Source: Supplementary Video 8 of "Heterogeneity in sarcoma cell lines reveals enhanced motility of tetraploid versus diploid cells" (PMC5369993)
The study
The authors work with cell lines grown from patients' sarcomas, derive diploid (2n) and tetraploid (4n) clones from them, compare how the clones divide, migrate and invade, and test drugs against mitotic and cytoskeletal proteins.

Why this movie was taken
It is the SP600125 condition of a 3D invasion assay; companion movies show buffer alone and another drug, reversine. SP600125 inhibits several kinases, including JNK, Aurora A, Aurora B and TTK. Cells of a diploid clone of the MFH152 line were first grown into a multicellular spheroid (about 1,000 cells seeded), then embedded in a collagen matrix containing the drug, with low serum (0.1%) to limit proliferation. The dose in this assay is not stated. Single panel, greyscale transmitted light, no fluorescent marker; the dark round body is the spheroid and the surrounding field is collagen matrix. One image per hour, with a printed clock (hours:minutes) running from 00:00 to 24:00. Scale bar 50 µm.

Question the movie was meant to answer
How do the spheroid's outline, size and surroundings behave over 24 h in collagen with SP600125?

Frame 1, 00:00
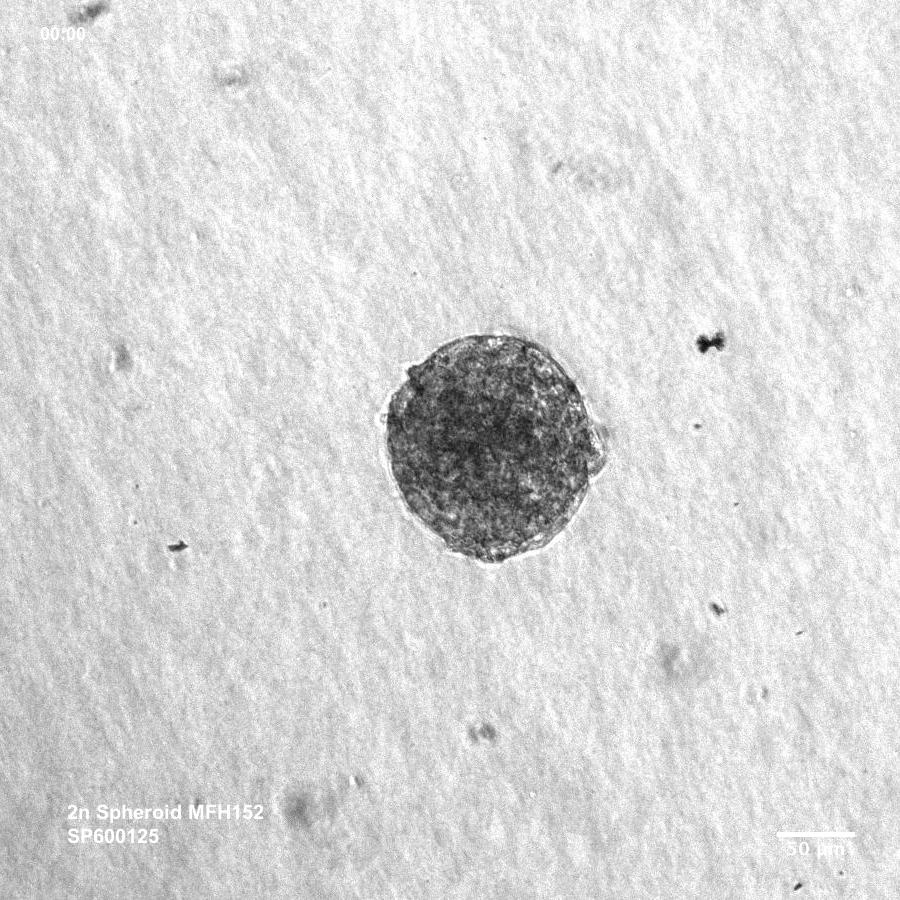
The MFH152 diploid sarcoma cells sit packed in a compact spheroid, held together by cell-cell contacts, cortical tension and probably matrix they secreted themselves, and now surrounded by collagen they could invade. In other mesenchymal tumours, rim cells leave such a mass by gripping collagen fibres through integrins, extending actin-driven protrusions, pulling with actomyosin and, where pores are tight, cutting fibres with proteases. SP600125 could interfere at several points: JNK signalling supports adhesion turnover and protease expression, while Aurora A, Aurora B and TTK mainly serve mitosis. With serum at 0.1% limiting division, any change in the outline should report mainly motility, adhesion, contractility or survival, though one drug with many targets cannot say which kinase matters.

At the start, invasion has not begun. The spheroid is about 130–145 µm across, plausible for roughly 1,000 compacted cells, and too thick and light-scattering for its inner cells to be resolved. Flattened surface cells probably form the smooth rim, which carries no spikes or strands into the gel. One small cap bulges from its flank, perhaps a few loosely attached or blebbing cells, and serves as a landmark. The scattered specks in the collagen are probably debris or stray cells, not emigrants, since they are already present at time zero.

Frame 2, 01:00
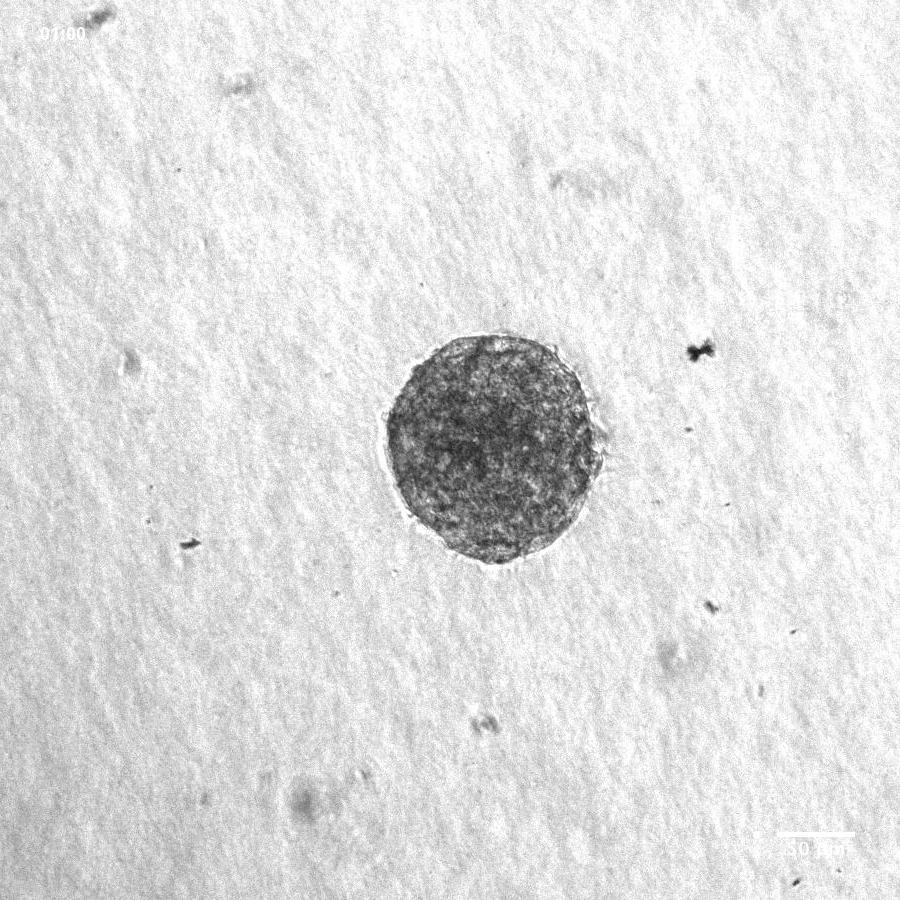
The spheroid is now pulling on its matrix: specks embedded in the collagen on every side have shifted toward it, mostly by about 5–9 µm in one hour, while its centre stays nearly fixed. Stage drift would carry them all the same way, so the gel itself is being drawn in. Rim cells have probably gripped fibres through integrins and are hauling on them with actomyosin, and fibre networks can pass such tension over hundreds of micrometres. Some gel settling could contribute, but convergence on the spheroid favours traction. At this unstated dose, SP600125 has therefore apparently not abolished adhesion or contractility.

The flank cap has lost its rounded bulge and sits lower against the mass, with fine spikes now reaching into the collagen, either thin protrusions or tensed fibres. No cell has left, and the spheroid's diameter is essentially unchanged, so this is matrix engagement rather than invasion.

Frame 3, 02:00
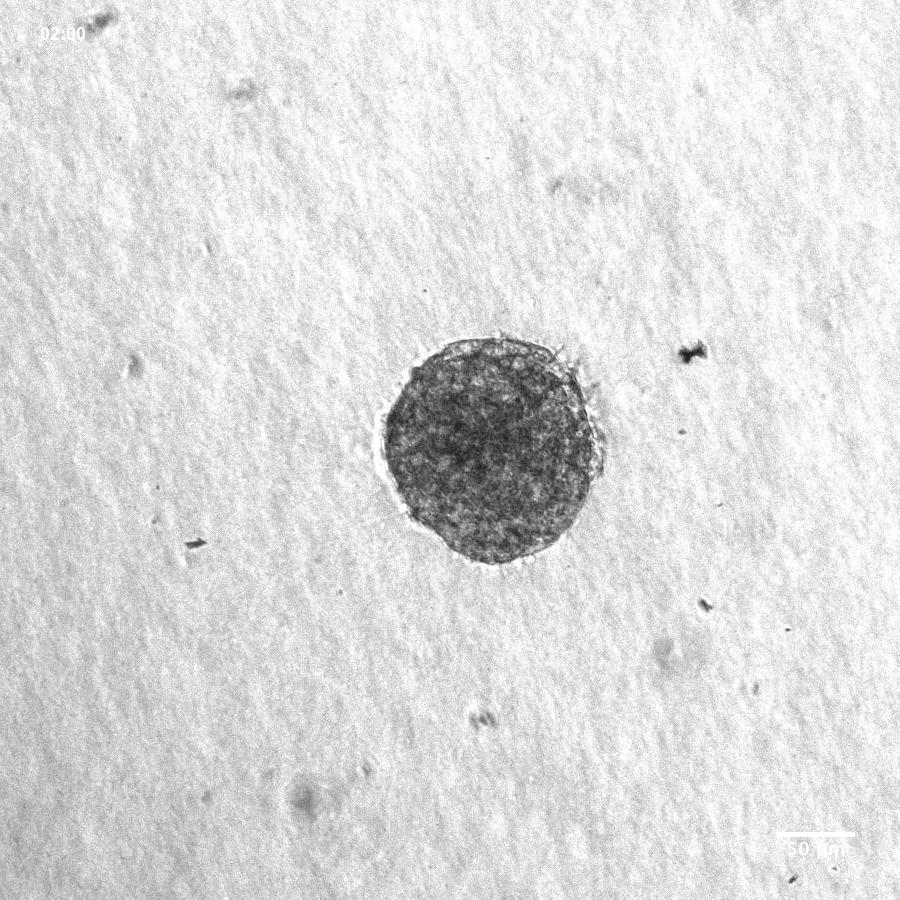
The spheroid keeps drawing the collagen inward, but more slowly: embedded specks on all sides have moved toward it by roughly 3–4.5 µm, against 4–9 µm in the first hour. Slack fibres have probably been taken up, so actomyosin now pulls against a stiffer network, though fading gel settling would also slow the movement. The pull is nearly equal in every direction and is not stronger facing the spiky flank, so the whole rim, rather than that one site, seems to carry the traction.

Rim cells are visibly engaging the matrix over a wider front. Short spikes now project from the shoulder next to the former cap, where the outline was nearly smooth an hour ago, and finer bristles mark other parts of the rim. They are probably actin-based protrusions, perhaps with tensed fibres attached. SP600125 at this dose therefore seems to leave early protrusion possible. No cell body has left and the diameter is essentially unchanged, so the cells' mutual adhesion still holds and invasion has not begun.

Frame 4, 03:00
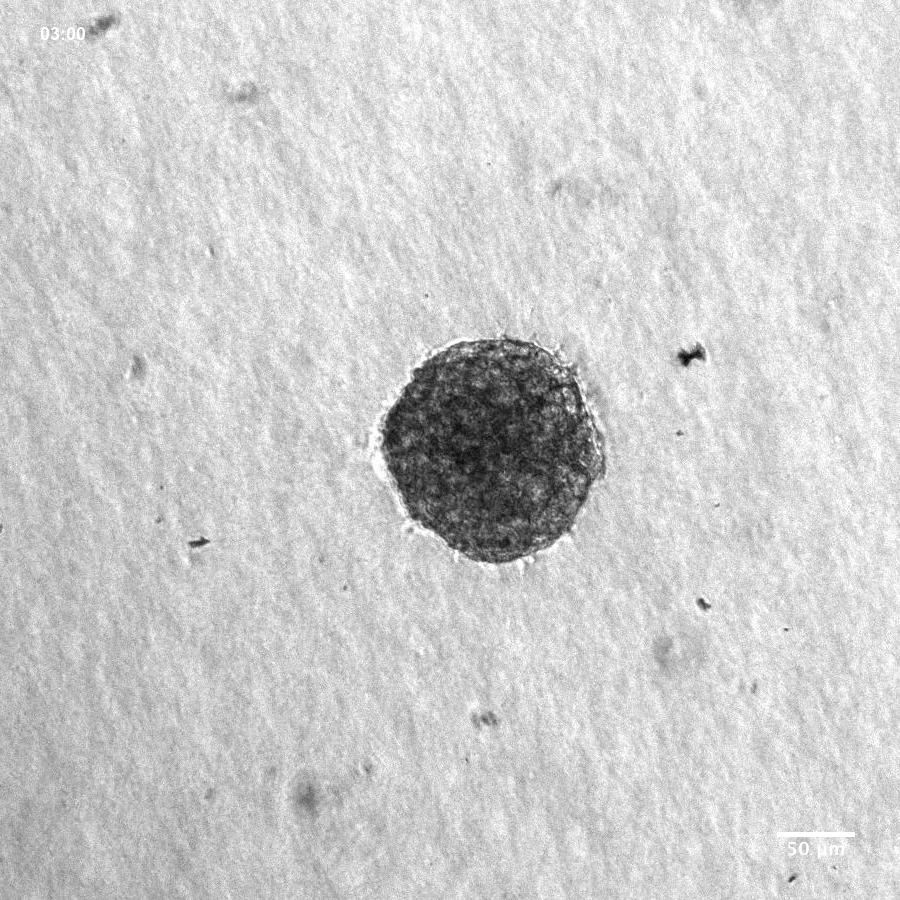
Protrusion is spreading around the spheroid while bulk gel contraction slows further. Rim cells on the flank opposite the former cap, and around the lower margin, now carry short spikes and a few blunt knobs where the outline was much smoother an hour ago. Most are only a few micrometres long, consistent with actin-based protrusions probing the collagen, though the blunt ones could be blebs. Engagement is thus visible around the whole rim, and SP600125 at this dose still permits it.

Embedded specks keep converging, now by only about 1–2.5 µm and again almost equally from all sides, as expected if traction is approaching balance with a stiffening network or if gel settling is fading. More protrusions therefore do not bring a faster pull.

The outline is slightly more angular, perhaps as rim cells tug unevenly, but overall size has barely changed. No cell body has left, so cohesion still holds.

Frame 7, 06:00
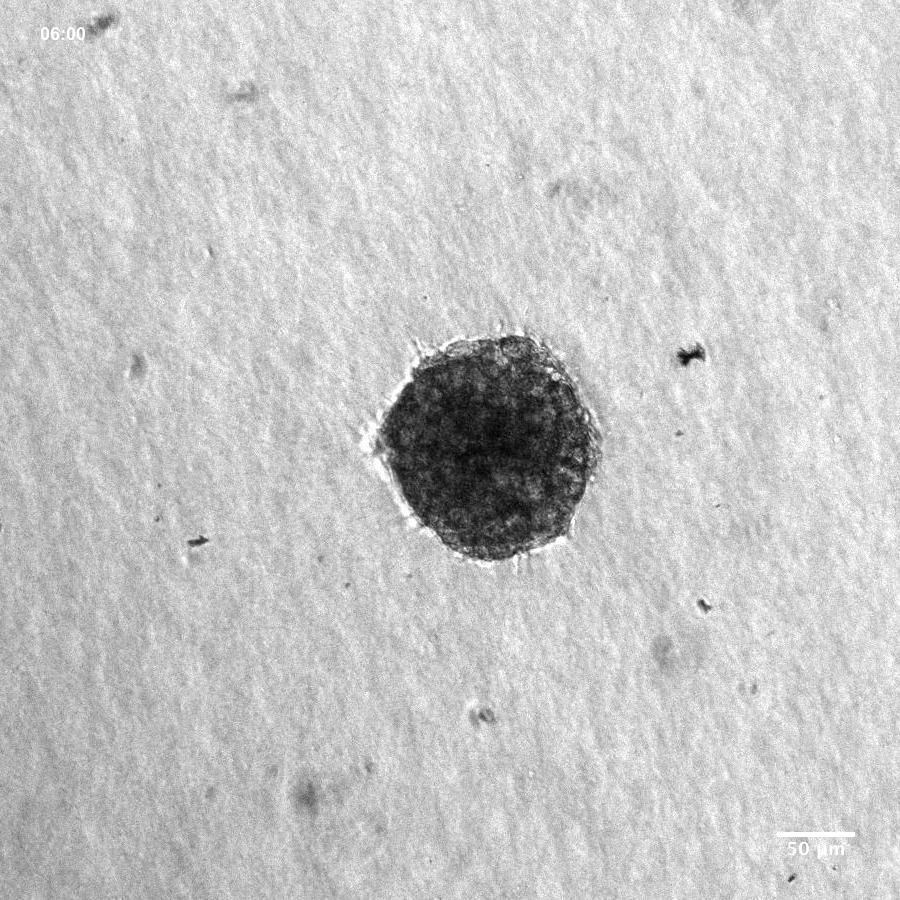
The spheroid's pull on the collagen peaks in this interval and begins to turn. Specks converged on average by another 0.5 µm up to 04:00, stood still to 05:00, and by 06:00 had started outward by about 0.3 µm on every side, a small but directionally consistent recoil. Traction was probably balanced first by a stiffer network and then began to weaken.

Rim cells meanwhile concentrate their engagement at a few sites. The rim is drawn into blunt corners bearing bundles of spikes. The sharpest, on the flank opposite the former cap, became a refractile, pointed knob about 10 µm long, mainly after 04:00. Local protrusion pulling on anchored fibres probably shapes it, and it is a candidate site for later invasion, though a bleb cluster could look similar.

The core has darkened, passing about a third less light relative to the surrounding gel than at 03:00, while a paler surface layer with discernible cell outlines now stands apart along the former-cap side and adjoining shoulder. Core cells may be packing more tightly or scattering more light as their contents change, while surface cells loosen, though a slight focus change could contribute. Overall diameter is little changed and no cell has left.

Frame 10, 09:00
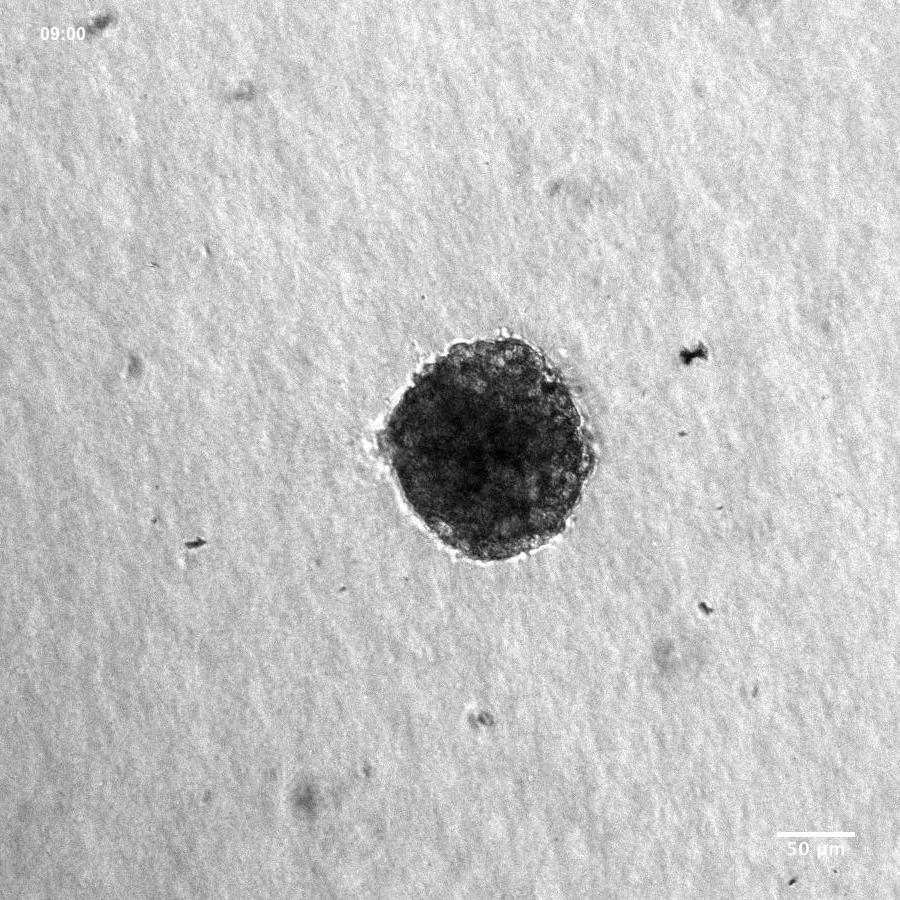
The spheroid is losing its grip on the collagen. Specks embedded on all sides have moved outward by about 1–2.5 µm in three hours, extending the faint recoil seen at 06:00, and that pattern excludes simple stage drift. A network stretched by cell traction would recoil this way if actomyosin tension fell or adhesions let go, although gel swelling could contribute. The partial recoil supports the traction reading over settling alone.

The rim cells are withdrawing at the same time. Spikes around the lower margin and shoulder had mostly shortened or vanished by 08:00, and the corners have rounded. Next to the pointed knob the main mass has pulled in by several micrometres, leaving ragged, refractile material that is probably retraction fibres, blebs or cell fragments. The candidate invasion site has therefore not advanced.

The whole mass is also tightening: its diameter has fallen by about 3 µm, and the core has darkened further. The paler shoulder layer is less distinct and the surface looks more granular, suggesting compaction, blebbing or early damage. Sustained kinase inhibition could destabilise adhesions or stress the cells, but neither cause can be assigned from this view. No cell has invaded.

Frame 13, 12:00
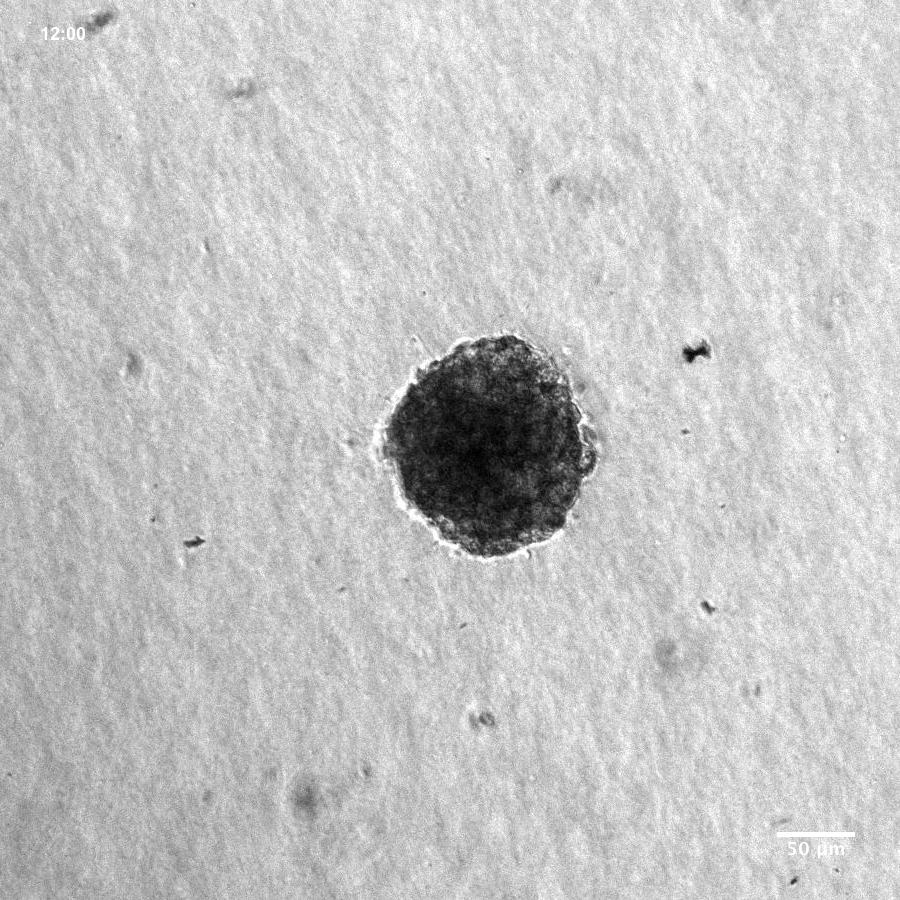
The spheroid keeps releasing tension and stays cohesive rather than renewing its attempt to invade. Collagen recoil continues, somewhat more slowly: once a small shared drift is allowed for, specks on every side, including those below, have moved outward by about 1–1.5 µm. Actomyosin traction has therefore not recovered. The gel has so far regained only about a quarter to a third of its early inward displacement, so much of the deformation remains, either as strain still held by cells or as fibres permanently rearranged.

On the flank that bore the pointed knob, rim cells kept a blunt, pale stump until 11:00 and then flattened to a smoother contour. Retraction fibres or blebs were probably resorbed or shed there, which weakens its case as an invasion site. Only a few short spikes remain elsewhere.

On the former-cap side, one or two rounded, translucent profiles about 10 µm across have become distinct against the mass since 10:00. They are probably loosely attached surface cells or large blebs, and their roundness argues against mesenchymal invasion. The mass has tightened by another 2–3 µm in diameter and no cell has left. Inhibited motility or early stress could explain this, but widespread cell death cannot be judged without a viability marker.

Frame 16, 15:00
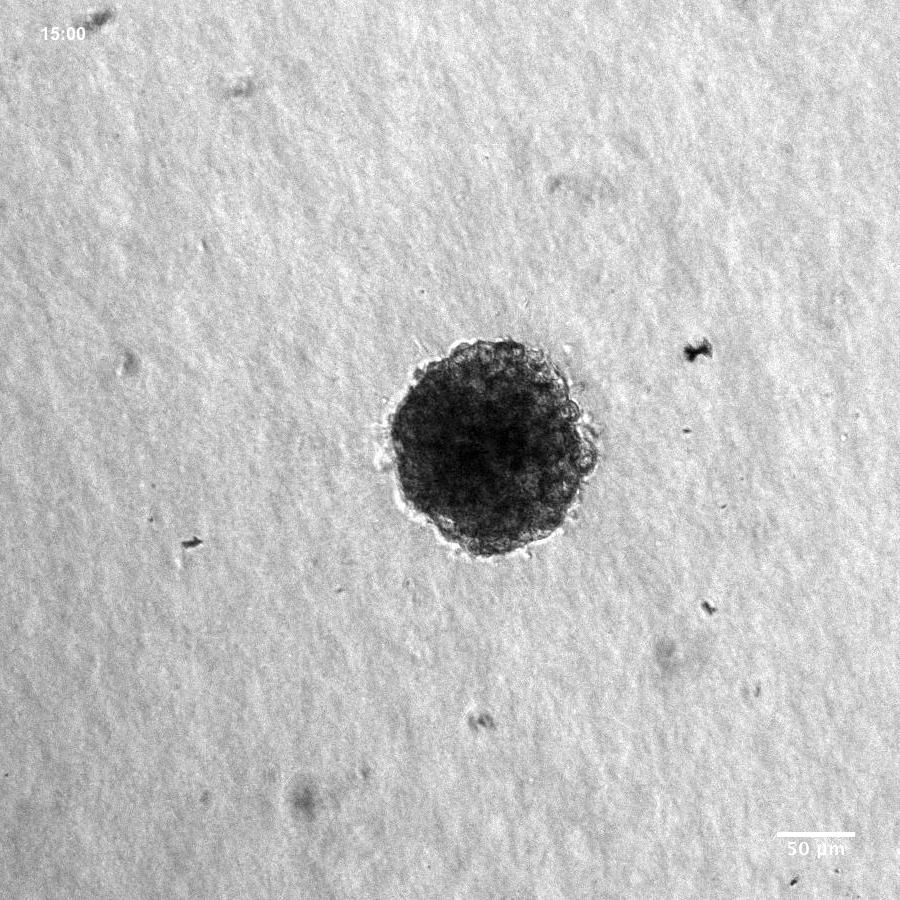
The spheroid's surface cells are rounding up as the mass keeps releasing its hold on the matrix. Along the former-cap side and the upper shoulder, the rim has become more scalloped and granular. Beside the rounded profile already there, another has bulged since 13:00 and stood out by 15:00 as a translucent body roughly 10–12 µm across. These are probably surface cells losing their flattened, spread shape, or large blebs. The older profile has kept its place since 12:00, which favours a whole cell. Weakened adhesion or early injury could produce rounding, and so could isolated mitosis, although low serum makes that less likely.

On the flank that bore the pointed knob, the dark mass has drawn inward by about 4–5 µm, leaving a refractile fringe of probable retraction fibres, blebs or fragments. The smoother contour seen there at 12:00 therefore did not last.

Embedded specks creep outward by about 1–2 µm on all sides, so collagen recoil continues slowly and traction has not returned. The spheroid is slightly smaller, and no cell has entered the gel.

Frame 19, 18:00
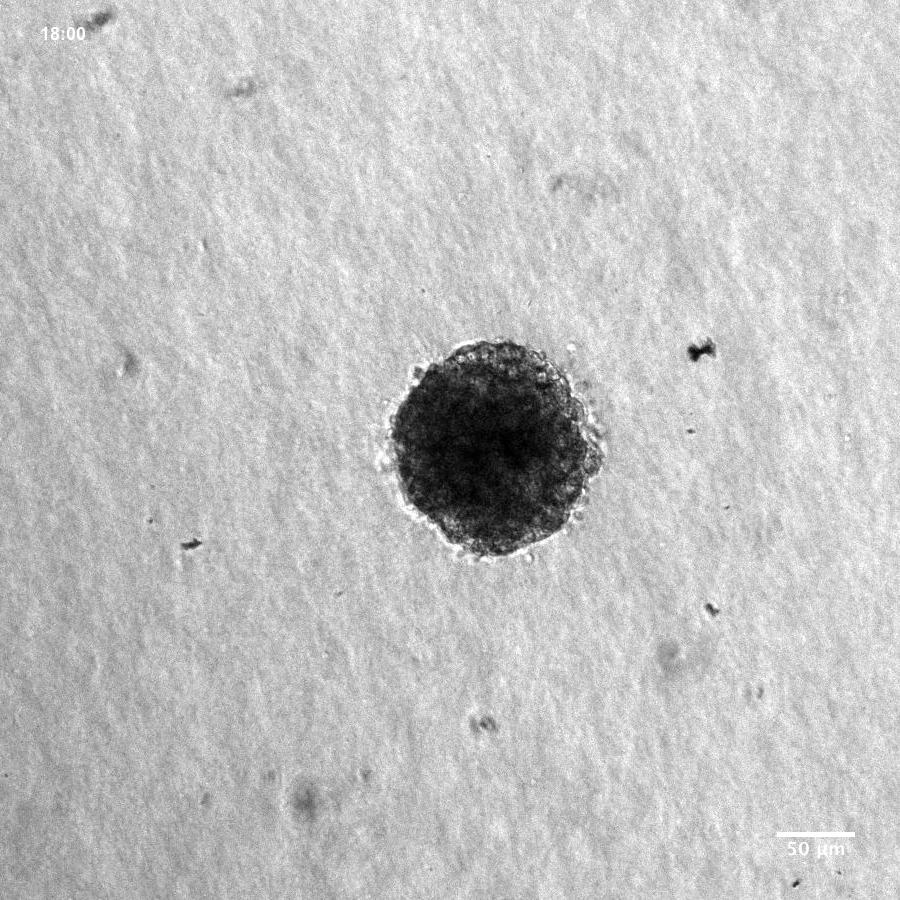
The spheroid's surface cells are shifting further from spread, gripping shapes toward rounded and perhaps blebbing ones. Along the top and the former-cap side, the rim now carries many small, refractile, bead-like profiles, a few micrometres across. On the shoulder opposite the former cap, a dark rounded body about 8 µm wide, earlier part of a corner of the rim, now stands proud as the neighbouring surface has flattened away from it. It has kept its place, so it is probably a cell or fragment left behind. At the lower margin, a short projection has given way to a round bead. Blebs form when pressurised membrane detaches from the actin cortex, so weakened adhesion, drug stress or early apoptosis could each explain the finer beads; without a death marker they cannot be separated.

The rounded profile that stood out at 15:00 lost its crisp border, but a pale bump remains at the same site, so it probably persists and only its sharpness changed with focus or shape. Fine lines at the opposite shoulder have faded, consistent with lost tension. After allowing for a slight shared drift, specks have receded by another 1 µm or so, the same rate as in the previous three hours, so the matrix is still relaxing. The spheroid has stopped shrinking, and no invasive strand has formed.

